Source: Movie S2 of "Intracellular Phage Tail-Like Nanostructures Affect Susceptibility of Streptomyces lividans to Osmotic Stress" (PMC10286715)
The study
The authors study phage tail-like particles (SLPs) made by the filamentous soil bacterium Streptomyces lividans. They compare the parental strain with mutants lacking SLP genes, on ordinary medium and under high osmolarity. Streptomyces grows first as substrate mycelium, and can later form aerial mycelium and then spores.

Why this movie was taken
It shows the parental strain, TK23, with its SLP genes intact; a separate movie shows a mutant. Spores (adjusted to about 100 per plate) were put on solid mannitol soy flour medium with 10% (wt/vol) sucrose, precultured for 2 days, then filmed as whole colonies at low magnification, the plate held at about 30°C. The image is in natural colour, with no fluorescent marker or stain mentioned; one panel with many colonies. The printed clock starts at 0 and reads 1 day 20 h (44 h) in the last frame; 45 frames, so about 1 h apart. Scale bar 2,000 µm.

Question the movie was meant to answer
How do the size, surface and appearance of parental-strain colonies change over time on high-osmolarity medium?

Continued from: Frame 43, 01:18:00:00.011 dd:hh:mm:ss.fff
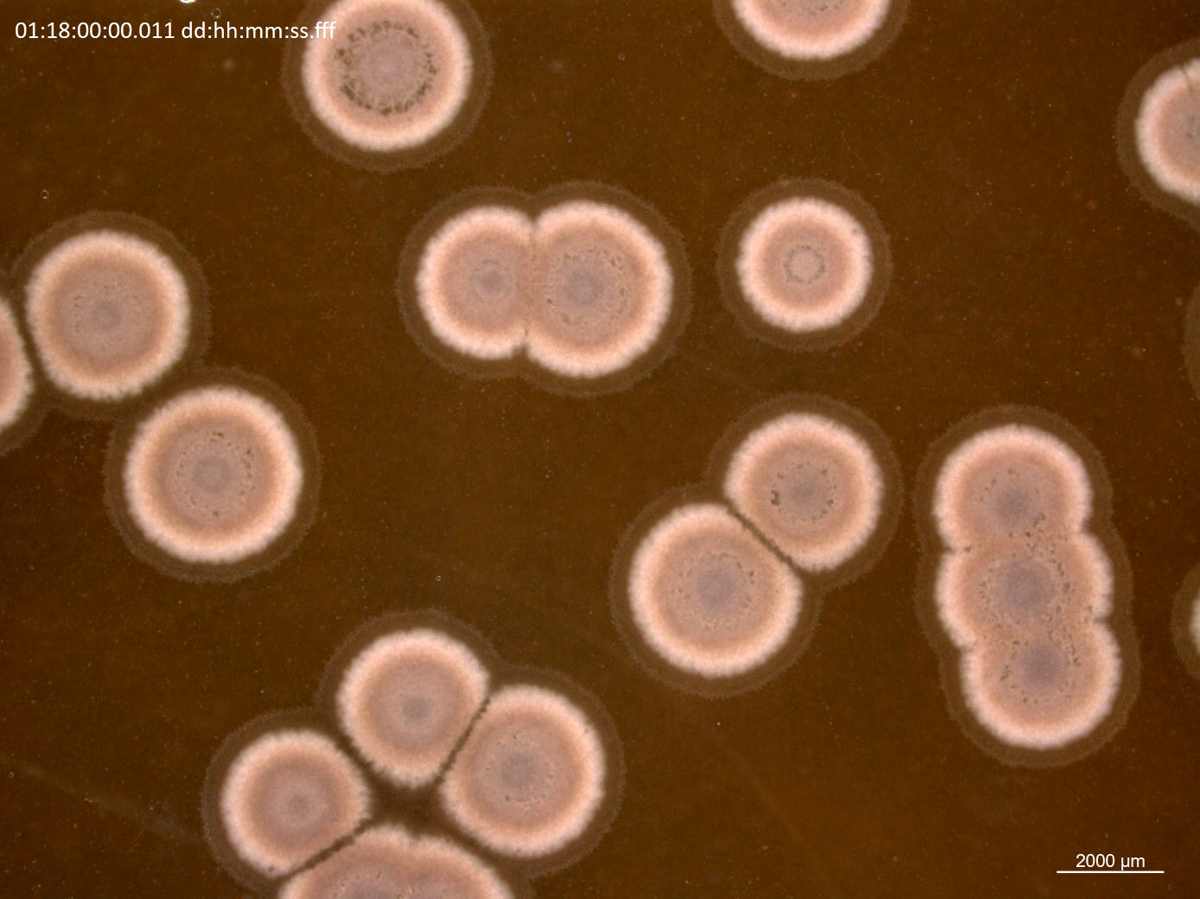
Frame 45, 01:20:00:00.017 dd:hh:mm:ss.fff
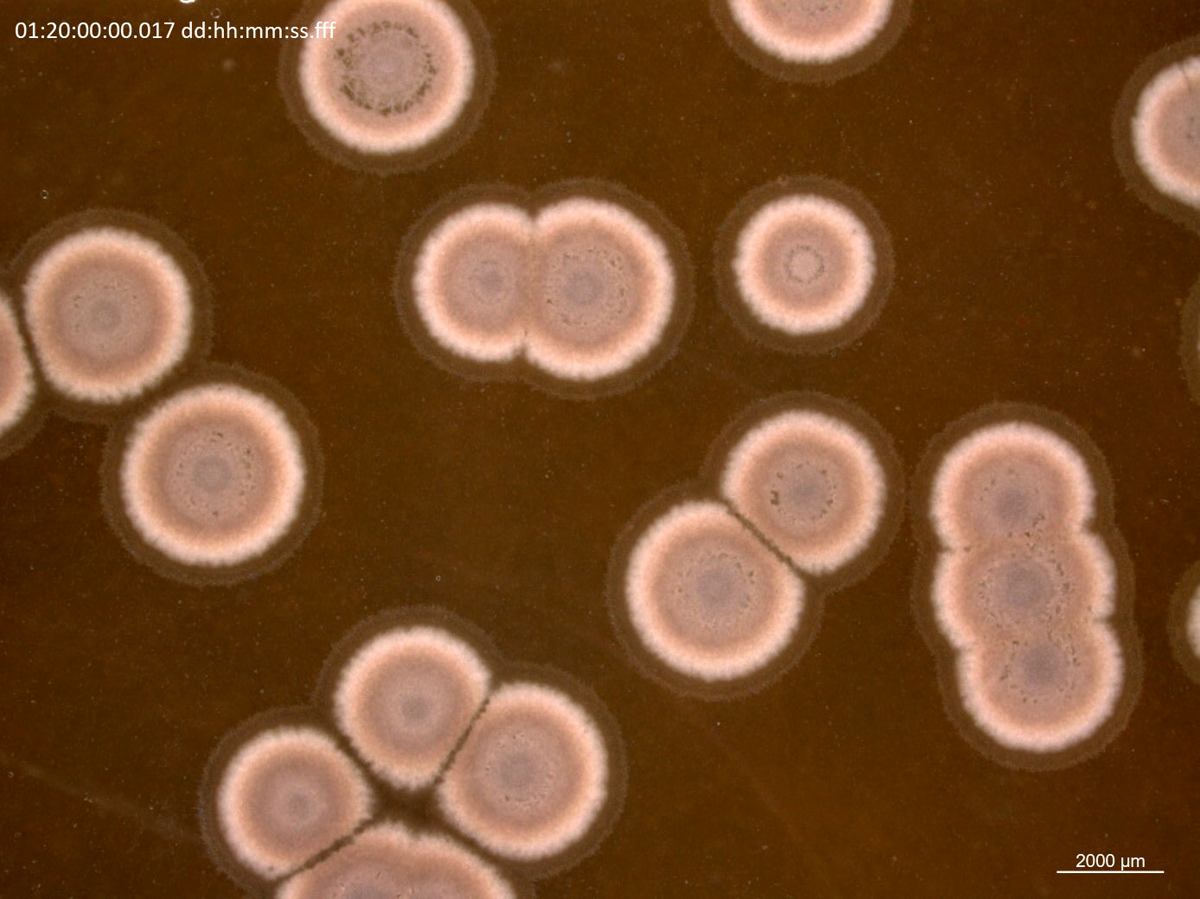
The colonies are still growing and maturing when filming ends, with only small gains over these two hours. The largest colony widens by about 0.1 mm, to roughly 4.2 mm, and its mat keeps pace at about 3.4 mm, so young hyphae are still colonising fresh agar and converting behind the rim at about the same distance. The dull inner disc edges outward inside the bright fringe, fitting continued ageing or early sporulation, though spores remain unresolved.

Most holes around older cores are now small and still closing, while the sparse-mat colony's broad ring of holes and several mat-free seams persist. Any dieback or inhibition there stays local; no colony collapses.

Overall, TK23 roughly triples its diameter in 44 h while keeping an ordered sequence: thin margin, probable aerial mat, dulling centre. Radial gain eases only slightly, from about 32 to about 28 µm per hour. Whether sucrose slows this growth needs ordinary medium for comparison, and any SLP contribution needs the mutant.

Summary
Each TK23 colony spreads by hyphal growth at its rim while the mycelium behind matures, so distance inward roughly tracks hyphal age. At 0 h, colonies were about 0.8–1.5 mm wide, mostly with pale centres in thin mycelium. Their free edges advanced about 32 µm per hour during the first day and about 28 late, taking the largest colony to 4.2 mm and the smallest to about 3.4 mm at 44 h.

From 12–18 h, pale patches and rings arose behind the rim; by 24 h they had joined into bands, and by 36 h into a nearly continuous mat. The mat is probably aerial mycelium, which Streptomyces generally raises from older substrate hyphae. It followed the rim at a lag of about half a day. Dulling followed in turn: cores turned tan, then greyer, during the first day, and later each zone of mat dulled within about half a day of whitening, giving a broad dull disc by 42–44 h. This is consistent with ageing or early sporulation, though no spores were resolved. Neighbours flattened on contact, and some later shared a joined mat.

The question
The movie clearly answers how size and appearance change. Parental colonies enlarge about threefold (the smallest over fourfold) and pass from pale-centred discs (0 h), through tan cores and patchy thickening (12 h), to a speckled band (24 h), then a bright-edged mat (36 h) with a broad dull centre (44 h). The rough, glinting early surface becomes more even as most holes slowly close, apart from some seams and one colony with a lasting ring of holes, and no colony collapses.

It answers only partly what the surface is made of, because aerial hyphae and spores are not resolved. It cannot show what sucrose or SLPs contribute; that needs ordinary medium and the mutant.

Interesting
First, the bare margin ahead of the mat stays near 0.4 mm in the largest and smallest colonies from 24 to 44 h, while the time lag lengthens slightly, from about 12 to 14–15 h. This leans toward distance from the rim rather than hyphal age alone as the trigger. I am fairly sure of the pattern, but the lengthening is small and the cause is a guess. Slowing growth by cooling, or varying nutrients, could separate time from distance.

Second, mat holes often lie near, or just inside, where each colony's rim stood when filming began: a small ring in the smallest colony, wider rings in several larger ones. Most shrink steadily, so conversion there was mainly delayed; in one sparse-mat colony they do not. A shared disturbance, such as moving the plate, may have marked young hyphae. I am unsure, since some colonies show few holes or holes elsewhere. Early death of young substrate hyphae, described in Streptomyces antibioticus (PMC1249576), is another possibility. Shifting the start time and live/dead staining would test both.

Third, colonies touching by about 12 h (the close pair and row of three) largely join their mats, whereas some that met later keep dark seams. The joined colonies also sit closer, with centres about 1.5–1.8 mm apart against 2.3 mm or more, so contact age and spacing cannot be separated here; confidence is moderate. Spores plated at set spacings, with nutrients added at seams, would test depletion against inhibition.

